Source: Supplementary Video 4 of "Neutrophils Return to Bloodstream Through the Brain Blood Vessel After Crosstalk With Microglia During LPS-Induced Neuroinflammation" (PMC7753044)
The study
The authors use two-photon microscopy through a cranial window in living, anaesthetised mice to watch neutrophils and microglia in the brain, with or without inflammation induced by lipopolysaccharide (LPS).

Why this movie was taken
It gives a close view of microglia in brain parenchyma under the two conditions. Left panel: control mouse (PBS injections). Right panel: LPS mouse (1.0 mg/kg into the abdomen daily for 2 days; imaging 6 h after injection). Both are CX3CR1-GFP/+ mice. Green: GFP, marking microglia. Red: PE-conjugated anti-Ly6G antibody given intravenously, marking neutrophils. Blue: CF405M-conjugated lectin (wheat germ agglutinin) given intravenously, marking blood vessels. Image stacks have 1 µm steps over a depth of 40-50 µm, apparently one stack per minute. The printed clock runs from 00:00 to 40:00, read here as min:s; 41 frames. Scale bar 30 µm.

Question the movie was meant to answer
What do microglial cell bodies and processes look like in control and LPS-treated mice, and does their appearance change during the recording?

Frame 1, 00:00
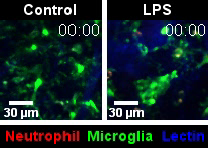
Microglia are the brain's resident macrophages. In healthy parenchyma, each keeps a small, fairly fixed cell body in its own territory and sweeps fine, branched processes through the surrounding tissue, sampling neurons, synapses and vessel walls. LPS in the abdomen reaches them largely indirectly: in other work, it activates TLR4 on endothelium and peripheral immune cells, and the resulting cytokines signal across the vessel wall and promote neutrophil adhesion. The experiment asks whether this changes microglial form, and whether that form shifts over 40 minutes.

In the control, GFP-bright somata about 10 µm across sit apart from one another, some with a tapering primary process, amid a faint mesh that is probably finer arbor; this fits surveillance. In the LPS mouse, the microglia look coarser and less evenly spaced: a GFP-positive mass about 50 µm long contains several bright lumps, probably clustered or swollen cells, while other cells form rounded, ring-like profiles. Ly6G signal is sparse, but one ring-shaped GFP cell overlaps it. That could be contact with a neutrophil, engulfed neutrophil material, stacking in depth, or autofluorescence. CX3CR1-GFP also marks some monocytes and perivascular macrophages, so not every GFP-positive cell need be a microglial cell.

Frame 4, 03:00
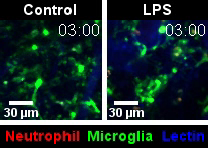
The LPS-exposed GFP-positive cells are reshaping within minutes, while the control somata hold position. The large mass remodels most: its terminal lobe becomes a compact knob about 6 µm across that stays almost in place as its connection thins to a faint strand. Meanwhile the mass loses its bright shoulder beside that neck, and a curved GFP-rich band appears around a darker interior. Actin-driven retraction and flow of cytoplasm could produce this, but movement of cells past one another within a cluster is also possible; one pass does not show whether the knob has separated. The dark space might be a vacuole, a gap between cells or unlabelled material.

Near the lectin-labelled region, the ring-like cell opens into a thicker crescent, so its ring was a transient shape. The cell overlapping Ly6G signal changes little, leaving contact versus uptake unresolved. In the control, only the fine, faint mesh shifts slightly, consistent with surveillance by processes around a stationary soma.

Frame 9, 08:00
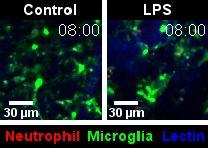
The LPS-exposed GFP-positive cells keep remodelling, and the big mass appears to take back its outlying knob. The knob stays bright until about 04:00, dims over the next two minutes, then by 07:00 stretches in line with the old strand and is nearly gone at 08:00, while the facing end of the mass gains a bright lump. This favours a bulb-tipped process being withdrawn over a detached cell, though movement out of the imaged depth could look similar.

At its opposite end, the mass closes its dark-centred loops within minutes and gathers into thick, stubby lobes. Such short-lived hollows argue against a stable vacuole; probably actin-driven folds or cups open and close there. The crescent cell concentrates GFP into a compact body beneath a fainter arch. The Ly6G-positive spots stay put, showing no crawling neutrophils.

Control somata remain fixed, but the elongated cell beside the vessel breaks into smaller lobes after 06:00, so control cells also reshape.

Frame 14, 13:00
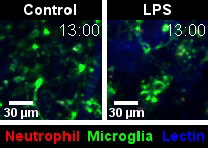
The LPS-exposed GFP-positive cells keep redistributing cytoplasm within roughly fixed footprints. The big mass finishes withdrawing its outlying process: the pointed remnant is visible until about 09:00 and gone by 10:00. GFP then fills the formerly dim end of the mass, small gaps appear by 12:00, and at 13:00 a bright rim encircles a dark space about 7 µm wide. The crescent cell also reopens, its compact body thinning into a ring by 10:00. Both cells therefore cycle between ring and lump, which fits actin-driven folds or cups better than irreversible swelling. Such cups could serve engulfment, but no labelled cargo is seen entering them.

The ring cell and the mass also seem linked by fine processes: two faint, parallel strands about 25 µm long run from the base of the ring to a small tuft on the mass, clear from 09:00 to 13:00. The tuft has been there since 00:00, so it is an existing arbor, and contact between the cells is unresolved. Ly6G-positive spots stay put, so neutrophil uptake remains unproven.

In the control, the vessel-side cell separates further into rounded lobes while most somata stay fixed: strong remodelling is not exclusive to LPS.

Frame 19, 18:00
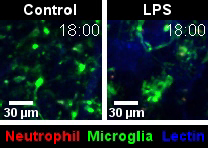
The large LPS-exposed mass closes another cup and gathers its separate lobes into a more continuous, ruffled body. Its GFP-rich rim stays open through 16:00, brightening on one side, then collapses into a narrow slit by 17:00. Meanwhile, the fingers on its flank shorten into knobs, form small loops and merge into a frilled edge by 18:00. A hollow lasting about four minutes fits a macropinocytic or phagocytic cup, or folded ruffles, but no labelled cargo shows uptake. Diffuse GFP now fills former gaps, probably because thin sheets spread between the lobes.

The tuft facing the ring cell brightens by about half by 17:00 and its branches spread apart, while the strands joining it to the ring fade. The ring cell narrows to a slit but keeps its arms along the edge of the lectin-labelled region, a position also compatible with a perivascular macrophage. Beside the Ly6G-overlapping cell, GFP-positive beads cluster and then dim while the overlap persists, so motile process tips are likelier than neutrophil movement.

In the control, the vessel-side cell gathers into fewer, larger lobes without regaining its original single outline. A small GFP-bright spot appears a few cell widths from the star-shaped soma by 18:00, either a process tip or something rising into the imaged depth. The other main somata stay fixed.

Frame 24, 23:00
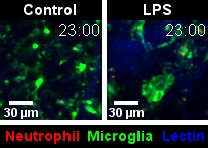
The large LPS-exposed mass spreads from separate lobes into a broad sheet, supporting the earlier suggestion that thin lamellae fill its gaps. The sheet first folds around a long slit at 19:00. Its far end then rounds, draws into a point by 21:00-22:00 and rounds again, probably through cycles of actin-driven protrusion and retraction. At 23:00 its brightest lobe opens into a small, GFP-rimmed cup, but no labelled cargo enters.

The ring cell briefly reopens its slit at 19:00, then loses GFP from that loop while one arm brightens, so cytoplasm may be shifting along the arms. The round, bright cell within the lectin-labelled region shrinks and loses about half its GFP without crawling away, as if passing out of the imaged depth. Beside the Ly6G-overlapping cell, GFP-positive beads join into a curved process at 21:00 and a compact knob by 22:00. The Ly6G overlap stays put, so this is local process remodelling without evidence of neutrophil uptake.

In the control, the star-shaped soma holds position while its short processes sharpen, consistent with surveillance. Another cell's long process fades from its far end, through retraction or a shift in depth, and the lower lobe of the vessel-side cell elongates.

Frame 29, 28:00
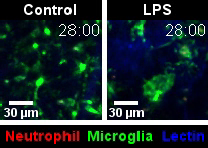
The large LPS-exposed mass closes its newest cup within a minute: the GFP-rimmed hollow is filled by 24:00, and the lobe stays compact and bright through 28:00. That is shorter than the earlier four-minute hollow and fits a folding ruffle, with no labelled cargo to support uptake. On another flank, a bright rim forms at 25:00, gathers into a bead by 26:00-27:00, then disperses, while the broad sheet holds its footprint. Local actin-driven folding probably moves cytoplasm around without carrying the cell forward.

The ring cell's loop disappears, leaving only a bead by about 25:00, and both arms beside the lectin-labelled region lose GFP. One arm breaks into beads and shortens toward a GFP-bright, elongated body farther along that region, and the other thins, suggesting withdrawal or a shift in depth. The round cell nearby fades by about half again, still in place, which favours depth over crawling. Near the persistent Ly6G overlap, the knob lengthens into a curved process by 27:00, then shortens against the cell by 28:00, again process motility without proof of uptake.

In the control, the star-shaped soma stays anchored as its short processes become less distinct. The small GFP-bright spot nearby grows into an elongated body about 9 µm long by 26:00. The neighbouring cell's long process brightens again, so its earlier fading was not lasting retraction.

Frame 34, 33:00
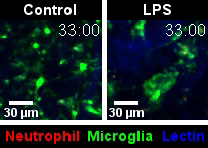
The large LPS-exposed mass redistributes GFP from its broad sheet to its margin and reaches toward the Ly6G-overlapping cell. A bright fold on its far flank appears at 29:00 and disperses by 30:00. The upper edge then brightens into a ruffled rim by 30:00-32:00 as the interior dims, and the near end sharpens into a point, advancing about 5-7 µm. Actin-driven ruffling probably thickens this edge while the sheet behind it thins. The compact bright lobe persists, so cytoplasm is moving around a fairly stable anchor, perhaps a soma.

Next to the Ly6G overlap, GFP gathers into a knob at 29:00, forms separate beads by 31:00 and regathers against the cell by 32:00-33:00. The Ly6G signal stays put, again without evidence of uptake. Fine processes now nearly bridge the two cells, but contact is unresolved.

In the control, somata remain anchored. One cell's long process dims while a bead brightens at its side from 30:00 to 33:00, where a short hook stood at 20:00-21:00. This is probably a side branch budding again, though a segment rising into the imaged depth could look similar.

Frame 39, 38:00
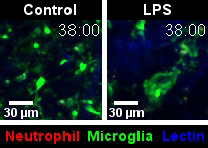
The large LPS-exposed mass consolidates its ruffled edge into a smooth, nearly continuous rim around a dim oval interior about 20 µm long. The interior is already dim at 33:00, and the rim sharpens from 35:00 and persists through 38:00, outlasting the earlier four-minute cup. Its size and residual GFP suggest a thin central sheet with a thickened margin, or cytoplasm draped around an unlabelled object such as a neuronal soma, more than a closing macropinocytic cup. The compact bright lobe shrinks slightly but stays anchored.

The pointed end slows, gaining only about 2 µm in five minutes. A beaded strand nearly joins it to the Ly6G-overlapping cell by 35:00-36:00, then breaks up and re-forms differently, so any contact is probably transient. That cell's knob disperses while the Ly6G overlap remains.

In the control, the star-shaped soma stays put as fine processes become more distinct around it by 37:00-38:00, fitting continued surveillance. Its neighbour's bead persists as a short stub on the long process, whose shaft partly refills with GFP, so this side branch has lasted at least five minutes.

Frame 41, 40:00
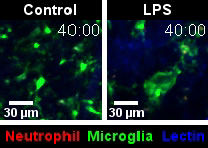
The large LPS-exposed mass settles into a nearly steady form, keeping its rim around the dim interior and its compact bright lobe in place through 40:00. The interior has now stayed dim for about ten minutes, which strengthens the case for a thin sheet or cytoplasm draped around something unlabelled over a closing cup. Activity is concentrated at the pointed end: a beaded strand nearly spans the gap to the Ly6G-overlapping cell at 39:00. By 40:00 GFP has gathered into a bead at the tip, with a short process hanging from the other cell, probably as fine processes extend and retract. The Ly6G overlap persists, with no evidence of uptake.

In the control, the curved side process near the large soma fades to a bead while the soma stays anchored, consistent with surveillance. Over 40 minutes, cells in both conditions remodel around fairly fixed positions. Some changes reverse, such as folds and cups, but others do not: the ring's loop is gone and the control vessel-side cell ends as two smooth bodies. The LPS cells start coarser and change more, but one field each cannot establish that LPS caused the difference.

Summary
Microglia survey brain tissue by extending and retracting fine, actin-driven processes around anchored somata. Peripheral LPS is known to alter this state, largely through signals crossing the vessel wall; in retina, activation of microglia by systemic LPS requires endothelial TLR4 (PMC9899393). In the control, main somata keep their relative positions for 40 minutes while processes fade, bead and return; the vessel-side cell fragments after 06:00 and regathers, ending as two smooth bodies, and a small GFP-bright body about 9 µm long appears from about 18:00.

In the LPS mouse, GFP-positive cells are coarser from the start. The large mass, one cell or several, withdraws its outlying knob by 08:00-10:00, forms and closes rimmed hollows (13:00-17:00, 23:00-24:00), spreads into a sheet by 23:00, then holds a rim around a dim interior from about 30:00 to 40:00. The ring cell keeps arms along the lectin-labelled region; its loop is gone by about 25:00 and the arms shorten and fade, by withdrawal or depth shift. Fine processes link the mass faintly toward the ring cell until about 20:00 and later almost join it to the Ly6G-overlapping cell. Ly6G spots shift with the surrounding tissue, so no neutrophil is seen crawling.

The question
The movie answers partly. Control microglia have compact, separate somata about 10 µm across with thin processes; appearance changes mainly in those processes, apart from the vessel-side cell (00:00, 08:00, 23:00, 40:00). LPS GFP-positive cells show a lobed mass about 50 µm long, ring-like profiles and coarse arms, and they change more: lobes at 08:00, a broad sheet at 23:00, a rimmed oval at 30:00-40:00. The GFP pattern stays more alike in the control, with a correlation of 0.84 between first and last frames against 0.67 in the LPS field after allowing for drift. The wider companion movie of the LPS field shows several similar dense masses among ordinary star-shaped cells, so this one is neither unique nor typical of every cell. One field per condition without a pre-injection recording cannot show that LPS caused this. GFP also labels some monocytes and perivascular macrophages, so cell identity is uncertain.

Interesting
First, the large mass keeps a dim, oval interior for about ten minutes, after shorter-lived hollows. It may wrap an unlabelled neuron or spread a thin sheet; the shape is clear, the cause uncertain. Neuronal and membrane labels with single-plane, faster imaging would separate wrapping, ruffling and uptake.

Second, one GFP-positive cell overlaps Ly6G signal from 00:00 to 40:00, and both shift together with the tissue. In a companion movie of inflamed brain, Ly6G-only cells arrive within 12 minutes while bodies bright in both channels stay fixed; the cell here resembles the latter. A stationary contact, engulfed neutrophil debris or autofluorescence could explain this; I have low confidence in uptake. Isotype-control antibody, a neutrophil reporter, orthogonal views and lysosomal staining would test it.

Third, a small, round GFP-bright cell in the lectin-labelled region fades in place, to about 70% of its starting GFP at 18:00, 20% at 28:00 and nearly nothing by 35:00. The wider companion movie, where no clock covers it, shows it shrinking without crawling, so passage out of the imaged depth is likelier than a monocyte leaving, though fast departure along the depth axis is not excluded. CCR2-RFP with TMEM119 or P2RY12 staining, in a deeper, drift-corrected stack, would identify and track it.

